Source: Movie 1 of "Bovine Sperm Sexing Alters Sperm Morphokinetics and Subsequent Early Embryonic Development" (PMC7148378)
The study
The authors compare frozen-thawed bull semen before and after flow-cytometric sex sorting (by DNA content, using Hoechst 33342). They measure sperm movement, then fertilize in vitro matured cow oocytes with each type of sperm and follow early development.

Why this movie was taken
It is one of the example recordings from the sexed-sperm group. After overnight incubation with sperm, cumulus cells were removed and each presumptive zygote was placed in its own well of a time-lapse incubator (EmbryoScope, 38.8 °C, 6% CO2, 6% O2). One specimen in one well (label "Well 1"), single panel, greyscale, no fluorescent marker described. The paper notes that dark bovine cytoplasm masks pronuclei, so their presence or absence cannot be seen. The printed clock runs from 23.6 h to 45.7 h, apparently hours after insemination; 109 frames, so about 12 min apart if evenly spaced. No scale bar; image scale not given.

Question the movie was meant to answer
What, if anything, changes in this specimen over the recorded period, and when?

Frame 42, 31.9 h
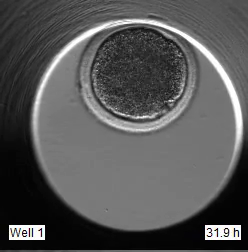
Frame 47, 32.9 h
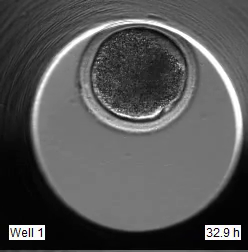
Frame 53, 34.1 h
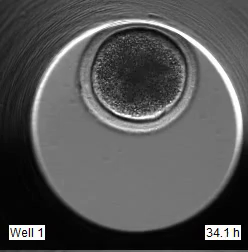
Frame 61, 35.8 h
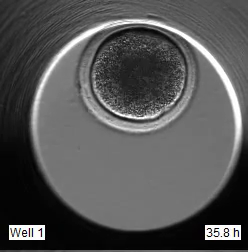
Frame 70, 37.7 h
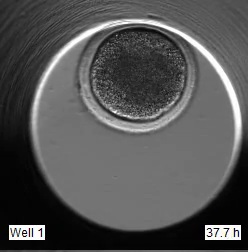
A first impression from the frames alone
An undivided egg contracts its cortex twice, about 10.8 h apart, and recovers each time. Seen: a smooth single cell loses about 2-3% of its diameter and folds at 31.5-31.9 h, relaxes by about 34 h, stays quiet for hours, then does the same from about 42.3 h. No boundary ever crosses the cytoplasm. Known: eggs of other animals show CDK1-timed surface contraction, and mouse embryos that cannot complete cytokinesis repeat their attempts. Inference: a cell-cycle clock may still run here without successful cytokinesis. A one-cell endpoint score would then hide an activated egg among the 'uncleaved, unfertilized' ones. Two events do not prove a rhythm, and an ageing oocyte with an unstable cortex remains possible.

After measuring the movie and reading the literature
Undivided cow egg contracts twice, hours apart
One cow egg that the source paper counts as unfertilized or arrested suddenly shrinks and puckers at about 31.6 hours and again at about 42.4 hours after insemination without dividing, and one other egg in the study does something similar once and then really divides about 8 hours later, so such an egg may be running a cell-division clock, although its DNA was never seen.

What is missing comes first. No DNA is visible, no sham-inseminated or parthenogenetic control was filmed, and the film ends before a third event could occur. Whether this egg was activated, and whether its contractions are failed divisions, is therefore inference.

What is seen is firm, in one egg. A cow egg exposed to sexed sperm, filed by the paper as unfertilized or arrested, abruptly contracts and folds at the lower right at about 31.6 h, smooths, and does so again at the same place at about 42.4 h. Area drops 3.3% and 3.2%, against frame noise of 0.09%. Each drop starts from a slight swelling of 1.5-2 h, so part of it is a return to baseline. The second episode is still subsiding at the end. Drift is at most 0.2 px; a strip outside the egg rises slightly at both events, far less than the cortex.

Of three other movies, none shows the pair. One, Movie 2, shows a single contraction at 30.9-31.6 h in an egg that stays one cell and then cleaves at 38.9-39.4 h. That shows that a failed first episode can occur in an egg with a live cell cycle. The main egg's first event also falls near first cleavage, as in Movie 3 at 31.1-31.5 h. I put failed cytokinesis in an activated egg at about 60%.

Several measurements weaken it. The 10.8 h interval exceeds the 8-8.4 h of Movies 2 and 4. Movie 2's contraction is nearly three times stronger, and it lacks the main egg's slow gathering and dispersal of dark cytoplasm, so I no longer use that as a cell-cycle sign. Swelling could not be tested in other eggs. The fold is shallow and one-sided. An ageing metaphase II egg with an unstable cortex remains a real rival, at about 28%.

The paper's text passages, supplement and time-lapse figures do not report it. Its 44.4 h still looks smooth and only 'no cleavage' is plotted.

The nearest known result is failed cytokinesis with recovery in human haploid parthenotes; cattle show abnormal first cytokinesis and reverse cleavage, and myosin-deficient mouse embryos fail repeatedly. What is left as new is the pair of contractions in one cow egg scored as unfertilized or arrested. The next step is to score contraction in all uncleaved eggs already filmed, then add controls and a DNA stain.

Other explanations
(1) Ageing, non-activated metaphase II egg with an unstable cortex or abortive fragmentation, about 28%. For: uncleaved, long in culture, small blebs at a fixed site, weak fold, no control that excludes it. Against: two sharp onsets after hours of quiet, swelling before each, first event at cleavage time, similar episode in an egg that later cleaves. (2) Late second polar body emission or polar body movement, event 1 only, about 6%. For: small blebs at frames 42-46. Against: 31 h is very late (established knowledge), it happens twice, half of the cortex moves. (3) Mechanical, osmotic or imaging disturbance, about 4%. For: small rise in the outside strip at both events. Against: drift at most 0.2 px, change strongest at one cortical site; background dims steadily with no step at either event. (4) Division along the optical axis hidden from view, about 2%. Against: no internal boundary in the frames viewed.

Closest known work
Nearest: PMC5484709 (opened by passages): time-lapse of human haploid parthenotes; failed cytokinesis, a furrow appears and the cell recovers to one cell, 26.3% vs 1.6% of normally fertilized embryos, 90% in the first cycle. Same: furrowing and recovery in a one-cell egg. Differs: human, nuclei seen, no paired failure described in passages read. PMC8096435 (opened by passages): mouse Myh9/Myh10 mutants fail most attempts, some all five, staying single-celled. Same: repeated failure. Differs: myosin II loss. PMC5945782 (opened by passages): bovine IVF with H2B imaging, abnormal first cytokinesis in 8.1%. Same: species and failure. Differs: chromosomes seen; repeated contraction not described in passages read. PMC13256426 (opened by passages): bovine 'reverse cleavage' to one cell. PMC5636809 (abstract only): starfish surface contraction waves under a cdk1 gradient. PMC7148378 is the source. Left as new: only the pair of contractions, 10.8 h apart, in a single cow egg scored as unfertilized or arrested.

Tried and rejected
Convexity of the outer outline: smooths over the fold. Zona area at event 2: tracker jump. Outline tracking in Movies 2-4: too jumpy to test swelling before cleavage. Cortical motion as positive control: it finds Movie 2's contraction and cleavage above threshold and Movie 4's first cleavage, but Movie 4's second division shows only as a plotted peak below threshold, and in Movie 3 it misses the furrow at 31.1 h because the specimen moves; Movie 3 was timed by eye. Dark-cytoplasm cycle as an interphase marker: dropped, since Movie 2 does not show the same course. Periodicity: not claimed from two events. Searches for repeated attempts in uncleaved cow eggs gave no direct match, on titles and abstracts only. PMC10036495 gave no passages and is not used.

